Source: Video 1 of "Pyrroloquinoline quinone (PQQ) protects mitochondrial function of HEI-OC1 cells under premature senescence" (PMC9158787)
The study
The authors use HEI-OC1 cells, a mouse auditory cell line derived from the organ of Corti. They expose them briefly to H2O2 (100 µM, 1 h) to induce premature senescence, with or without one day of pretreatment with pyrroloquinoline quinone (PQQ, 0.1 or 1.0 nM), and examine mitochondrial function, shape and motility.

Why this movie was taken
It illustrates the motility analysis. It is a confocal Z-stack projection of the mitochondrial-rich region beside the nucleus in a single cell. Red is mitochondria; the methods name the dye as TMRE, which accumulates according to membrane potential. Particles were tracked with TrackMate in ImageJ/Fiji; the magenta circles are presumably detected particles and the coloured lines their tracks, drawn in some frames and absent in others. The meaning of the line colours is not given. Images were taken every 3 s for 3 min; the printed clock runs from 00:01 to 03:01. Scale bar 1 µm. Which treatment group this cell belongs to is not stated.

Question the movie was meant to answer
How do individual mitochondria move, and does their arrangement change, over three minutes?

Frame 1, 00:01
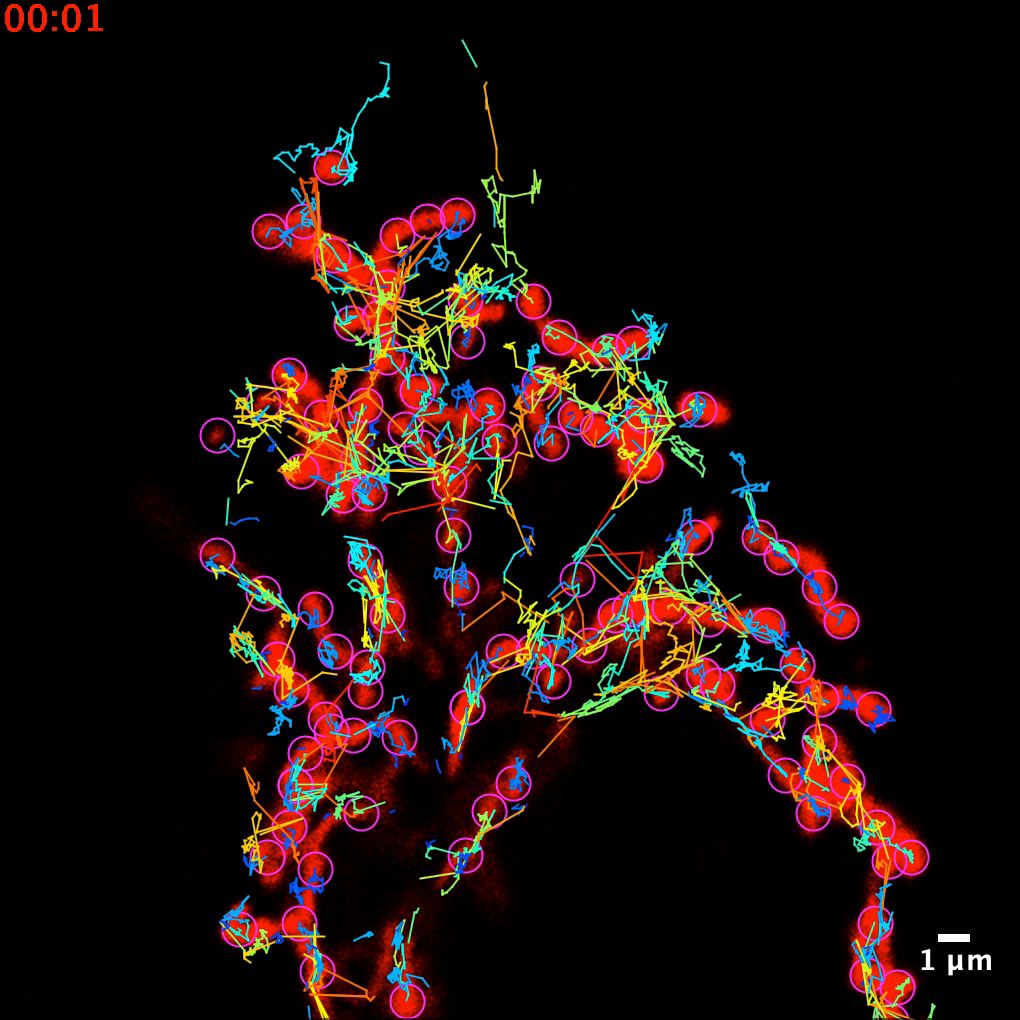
These mitochondria crowd beside the nucleus of one HEI-OC1 cell, which probably occupies the dark space beneath the curved arm of organelles. They are polarised: TMRE is a cation drawn into the matrix by the membrane potential that respiration maintains. The bright signal therefore shows that they hold charge, though its near-saturation hides graded differences, and fainter patches could be less polarised or simply thinner or deeper.

In mammalian cells generally, kinesin and dynein, coupled through Miro and TRAK adaptors, carry mitochondria along microtubules, while fusion and Drp1-driven fission remodel them. Tethers to ER and cytoskeleton limit travel. The experiment asks whether oxidative, senescence-inducing stress and PQQ alter this mobility; this cell's treatment is unknown.

At the start, the population mixes short rods and rounded bodies with longer chains or tubules, densest in the upper cluster and strung along the arm. Several detected spots share one continuous stretch, so a spot is not necessarily a separate mitochondrion. The tracks, already drawn at one second, must include later positions. Many are tangles about a micrometre across, suggesting confined jiggling, and a few extend several micrometres, perhaps by transport. The long, straight jumps between crowded neighbours may be linking errors.

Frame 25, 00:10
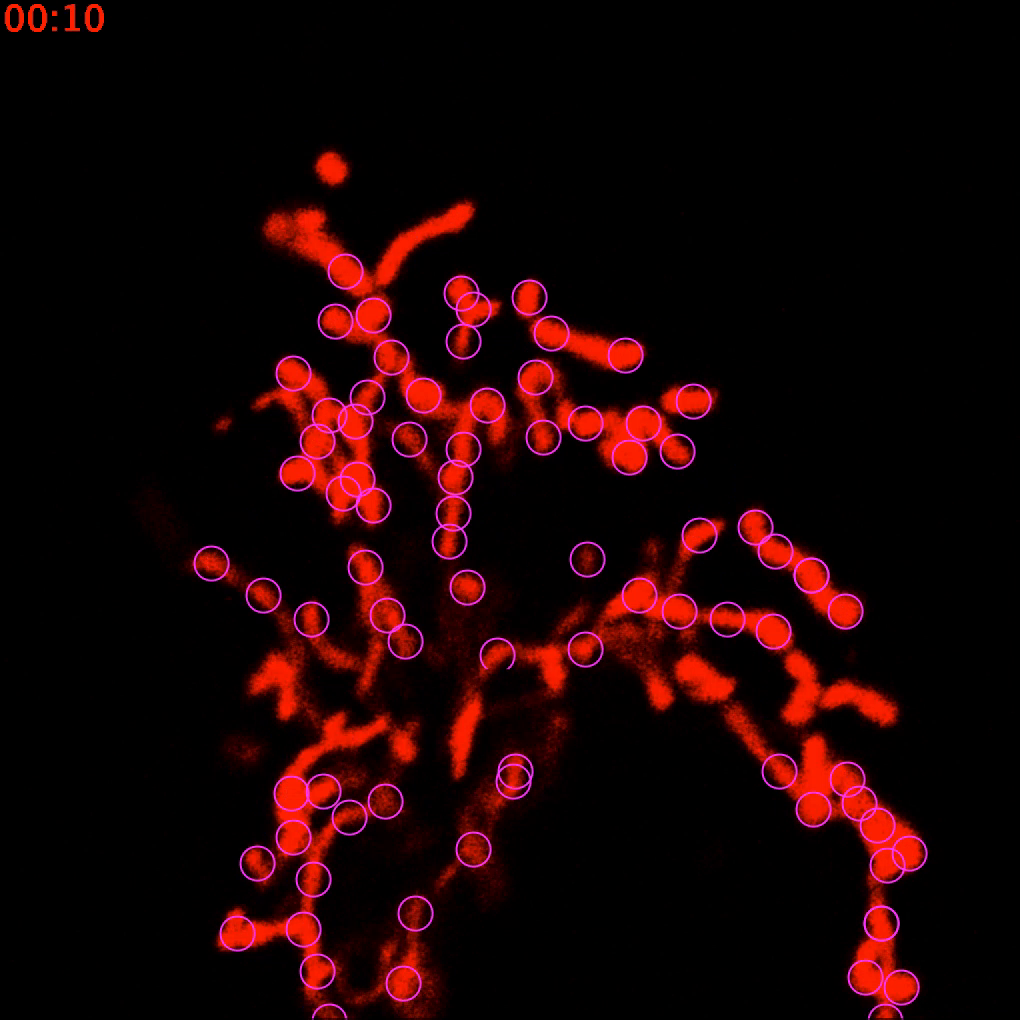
Over these nine seconds, most mitochondria flex and jostle in place rather than travel, as expected if tethers to ER or cytoskeleton hold them. The isolated round body at the cluster's outer edge barely moves, so the long track beside it must belong to later times. A dim organelle between the cluster and the arm shifts by roughly half a micrometre or more, too little to tell motor transport from jiggling.

Without the tracks, the population looks more tubular than I first suggested, with hairpins, branches and bent rods. Two local rearrangements stand out. A short bulb separates from the end of a rod on the cluster's outer side, perhaps by fission. Nearby, the gap between a hairpin and a neighbouring clump narrows until they seem to touch. In a projection, a thin neck or overlap could mimic either. TMRE remains strong where detection circles are missing, so those mitochondria have not depolarised.

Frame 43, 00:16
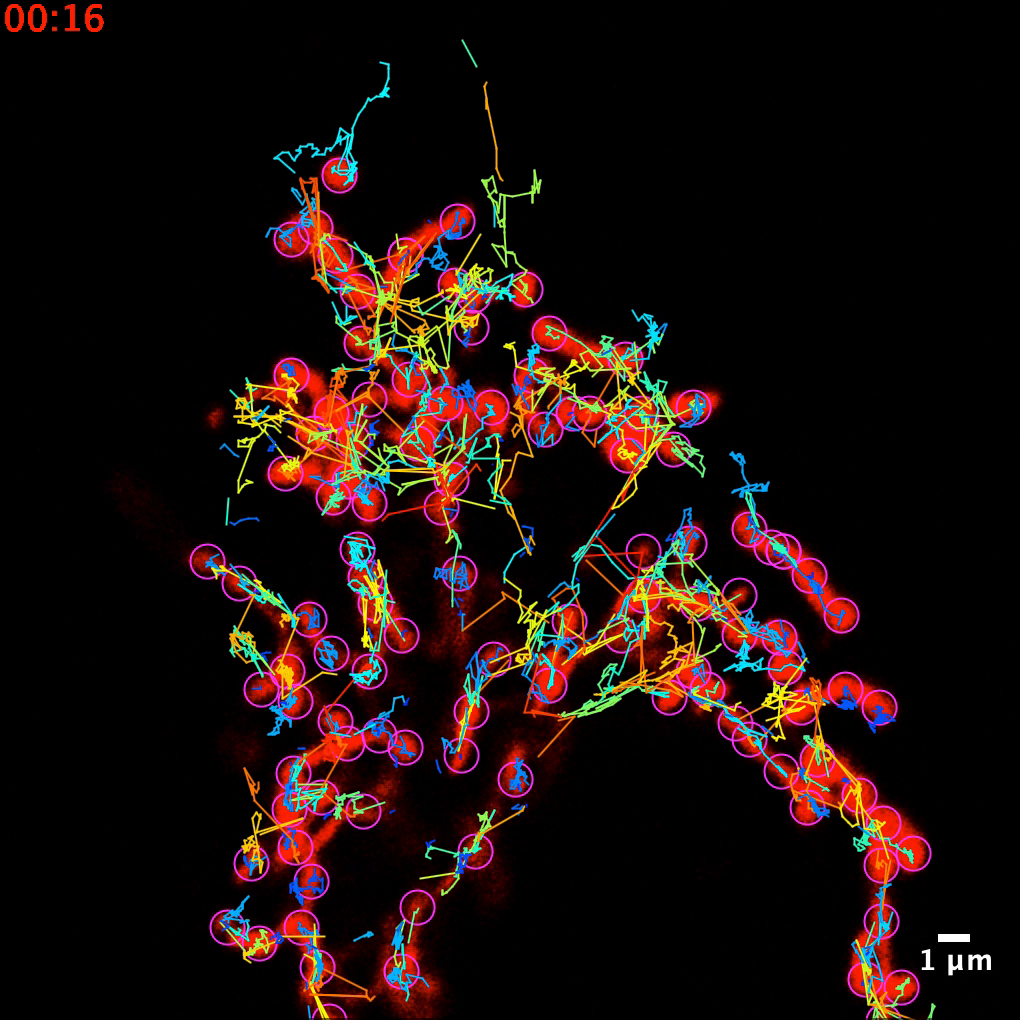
Most mitochondria remain anchored in place while their tubules keep flexing; none makes a clear directed run in these six seconds. The outer rod on the arm holds its position, and the isolated round body drifts only about 0.3 µm, within the range of jostling.

The bulb that parted from the cluster's outer rod stays separate and has become a short rod itself, with a slightly wider gap. That strengthens the fission reading, although a thin connection could still escape detection.

Deeper in the cluster, a branched tubule's stem appears to shorten by about 1 µm toward its branch point. Recoil, motor pulling or tilting out of focus could each explain this.

The dim organelle between cluster and arm is no longer detected at its old site. A new detection nearly 2 µm away lies where a faint protrusion was already present, so linking the two as one fast-moving mitochondrion would be unsafe.

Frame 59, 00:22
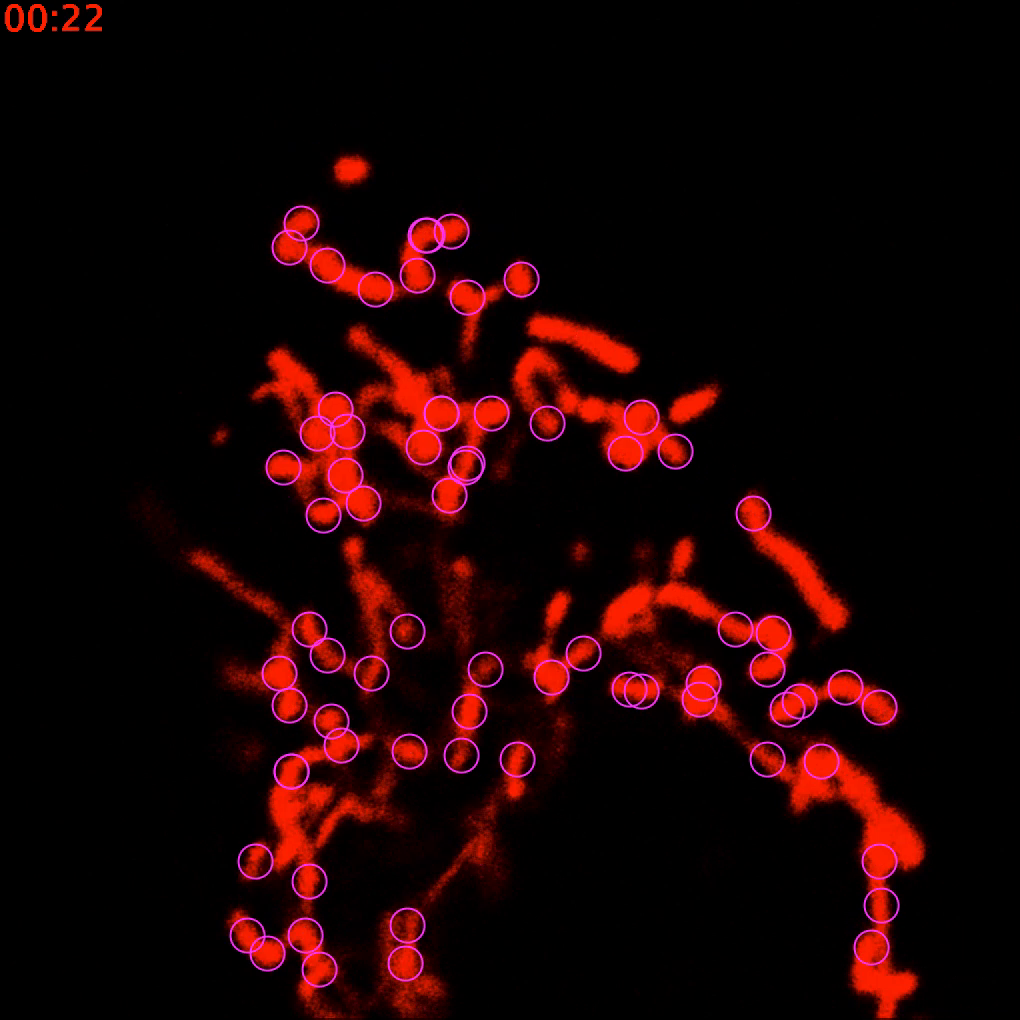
Most mitochondria still show no long directed run, but individual ends explore and meet neighbours. On the arm, the upper tip of the outer rod creeps about 0.5 µm along the rod's axis while its other end barely moves. That suggests local pulling on one end, perhaps by a motor, against an anchored body, although straightening or tilting could look similar.

At the cluster's outer edge, the short body that parted from the outer rod now meets a different organelle: it and a forked tubule close their gap until a thin bridge seems to join them. The nearby hairpin opens and looks continuous with the beaded chain leading to the clump. Both could be contacts preceding fusion, but without evidence of content exchange, overlap in projection remains possible.

The dim organelle between cluster and arm is visible again near its earlier site, while the faint protrusion persists separately. This supports a lapse in detection rather than a fast 2 µm journey. The isolated body drifts only about 0.4 µm.

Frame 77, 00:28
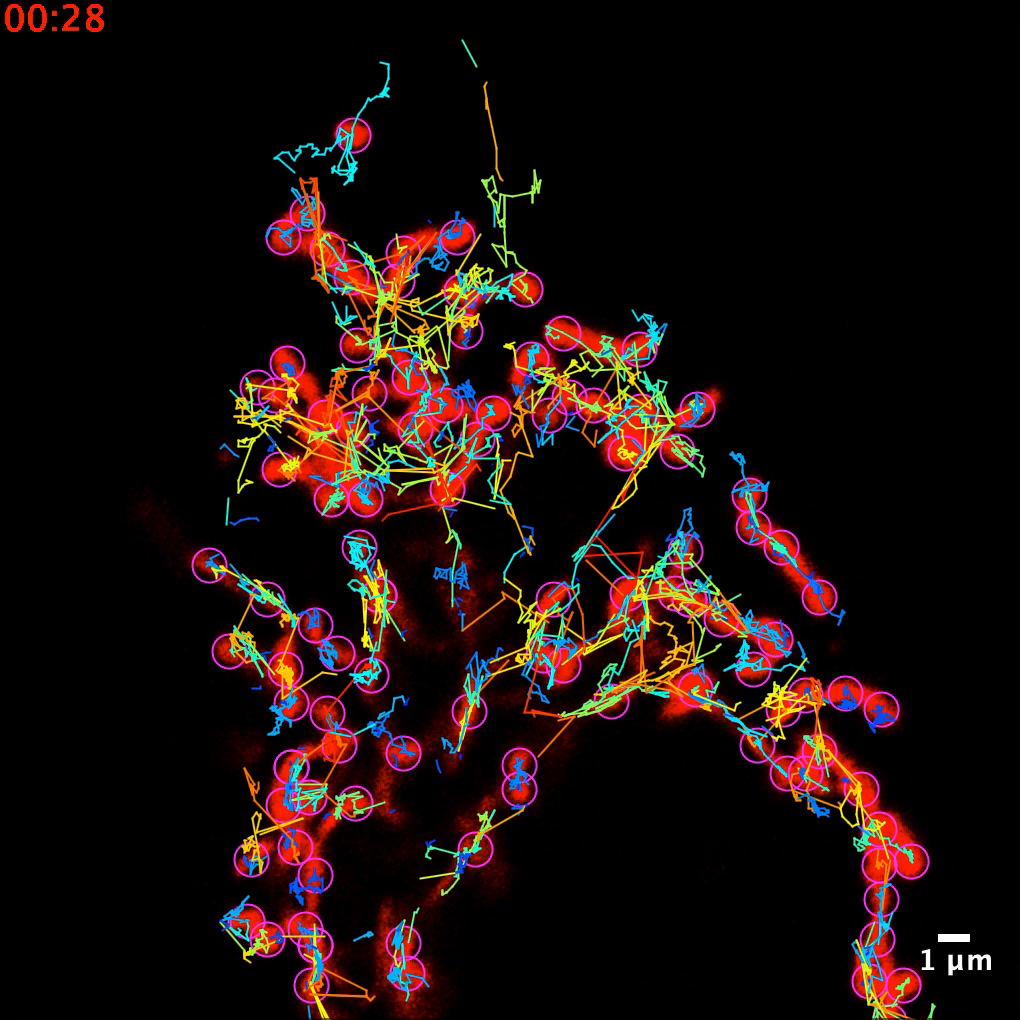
The isolated mitochondrion at the cluster's outer edge now leaves its local jostling and moves about 1 µm outward in six seconds, away from the cluster. It advances in the same direction over both three-second intervals, averaging about 0.2 µm/s. This is the best candidate so far for transport, perhaps by a motor on a microtubule, though a brief drift after release from a tether could do the same. Most of the population stays anchored.

The arm's outer rod continues creeping along its axis, and its trailing end now seems to follow by roughly half a micrometre. That favours pulling on the whole organelle over straightening alone.

In the outer cluster, a bent chain and a hooked tubule, touching end to end, look continuous by 00:25 and still do at 00:28, as fusion would allow. The bridge from the forked tubule to the short body thins steadily from 00:22 to 00:28, so that contact seems weaker: perhaps a stretched neck, perhaps two tips only resting together.

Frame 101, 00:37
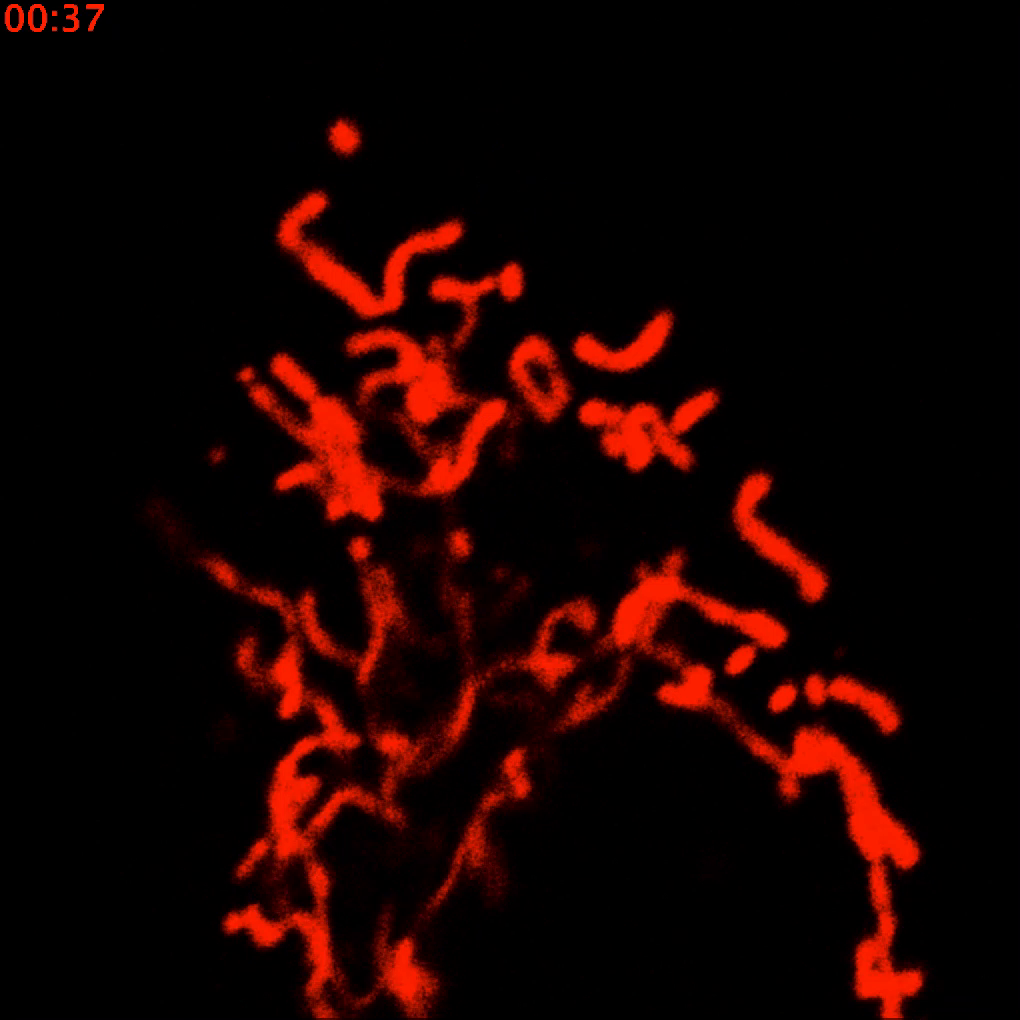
Mitochondria on the arm appear to divide: between 00:31 and 00:34 the hooked end of one tubule parts from its shaft as a small oval, and the end segment of a beaded rod beside it separates in the same three seconds. Both pieces were continuous with their parents at 00:28, and narrow gaps hold at 00:37. Fission is the simplest reading, though a thread below detection could remain.

The isolated mitochondrion's outward run has stopped: over these nine seconds it shifts only about 0.25 µm, mostly by 00:31. A brief slip before a tether held again would fit as well as a motor pausing. The arm's outer rod creeps on by about half a micrometre, its leading end now hooked.

Between the cluster's two groups, the hairpin has curled into a small ring, clearly separate from the beaded chain. Reversible donut mitochondria accompany raised reactive oxygen species elsewhere (PMC10997448), but one ring cannot reveal this cell's treatment, and overlapping ends could look the same. The forked tubule's bridge to its small neighbour opens at 00:31 and is back by 00:37.

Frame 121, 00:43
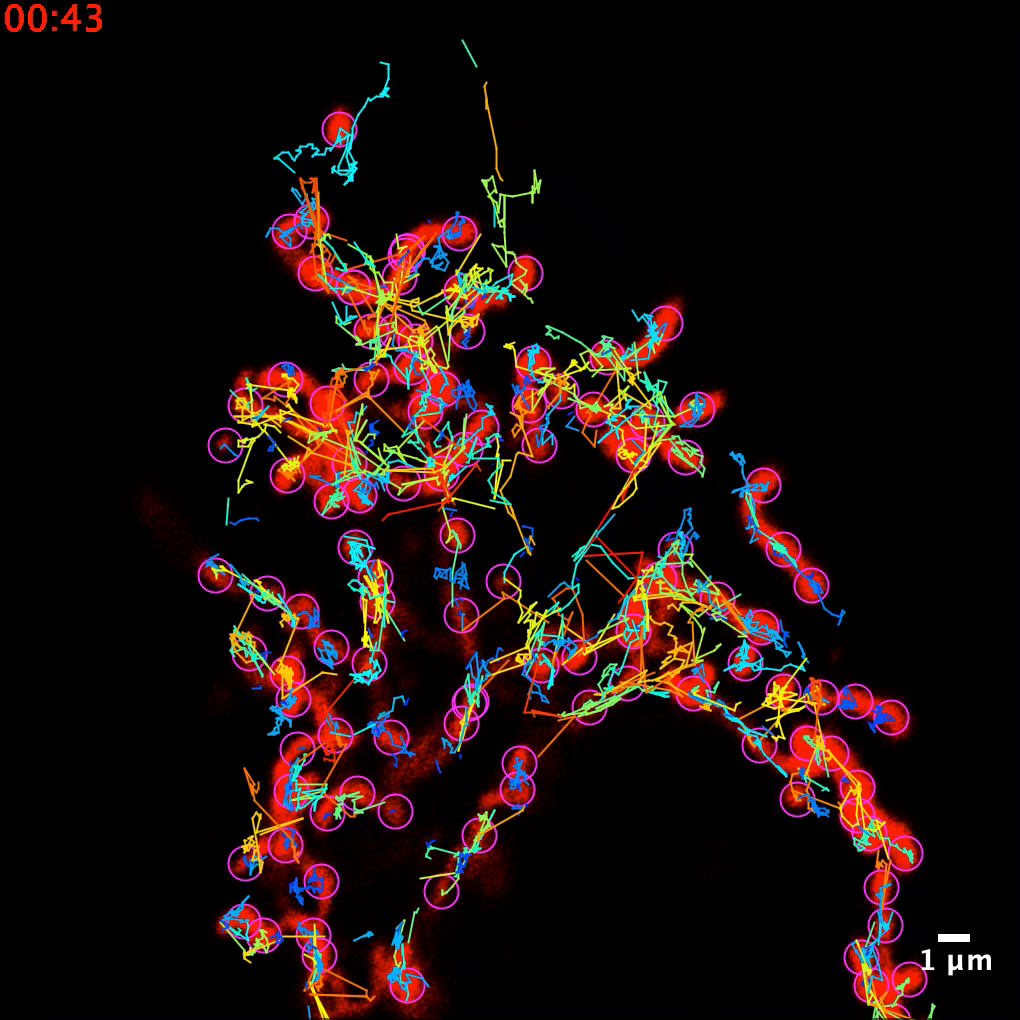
Mitochondrial contacts in this cell form and give way within seconds, so touching alone does not establish fusion. The small ring between the cluster's two groups has opened by 00:40 and is a hairpin with one short limb at 00:43. If its ends had fused, fission must have cut it again within about three seconds. More probably a flexible organelle bent until its ends met or overlapped, then sprang open or tilted. A hooked tubule near the inner side of the arm now curls into a ring-like loop, which fits the same flexing.

The bridge between the forked tubule and its small neighbour has thinned again. The bent chain and hooked tubule remain continuous, making them the stronger fusion candidate. The two pieces that parted from the arm's tubules are still separate, which supports fission there.

Long-range transport is still absent: the isolated mitochondrion shifts only about 0.3 µm, and the arm's outer rod has largely stopped creeping, as if paused or tethered.

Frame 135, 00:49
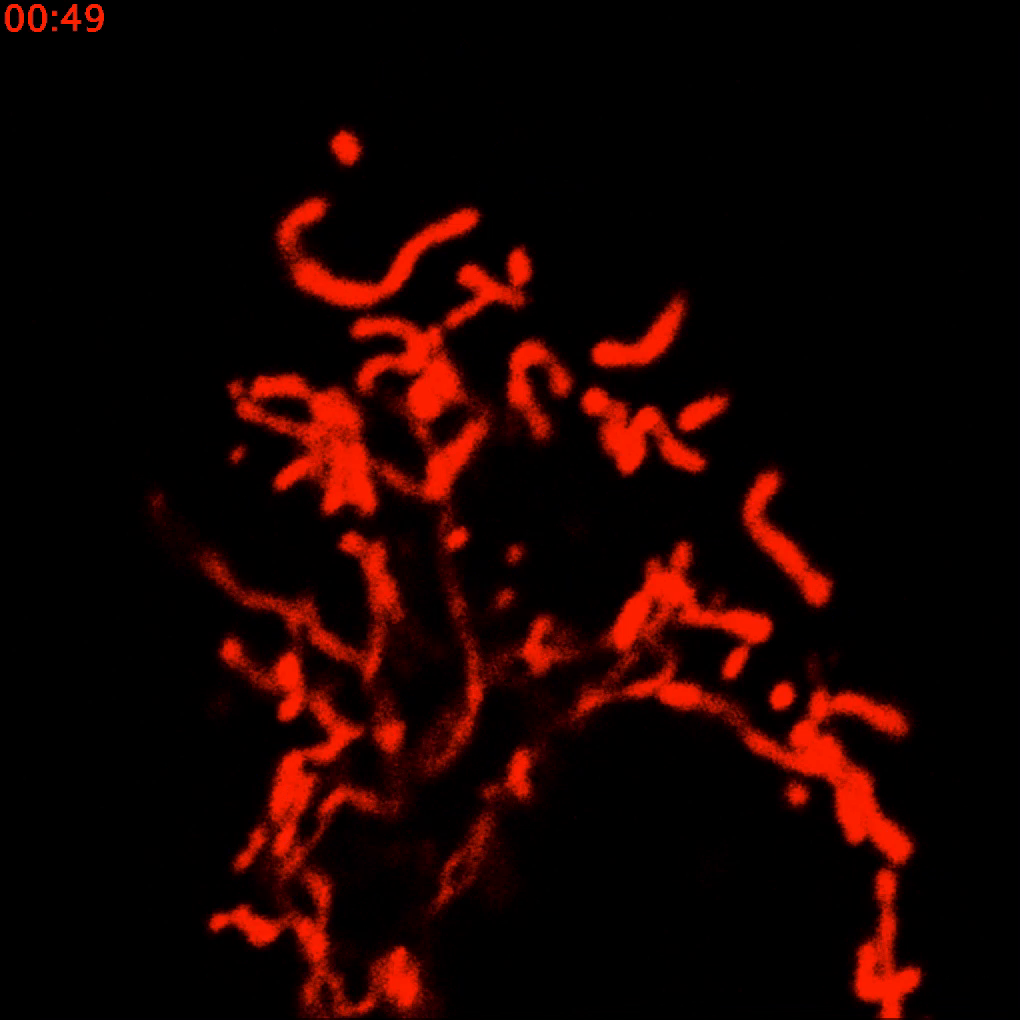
The best fusion candidate grows stronger: the bent chain and hooked tubule now form one smooth, S-shaped mitochondrion about 9 µm long, with no obvious notch at the join. They have looked continuous since about 00:25, as expected if their membranes had merged, though only matrix mixing would prove it.

The hairpin between the cluster's groups keeps its short limb joined at the top, favouring one flexible organelle that curls and opens. The forked tubule touches its small neighbour again, so their contact is intermittent.

The isolated mitochondrion jogs about 0.3 µm by 00:46, then drops back toward the cluster, ending roughly 0.6 µm from its 00:43 position. This reversal could reflect opposing motors or elastic recoil from a tether, and it cancels part of its earlier run.

Between cluster and arm, two small bodies brighten side by side from 00:46. They lie more than 2 µm from where the dim organelle faded after about 00:31, so they are probably different mitochondria rising into the imaged depth rather than its daughters.

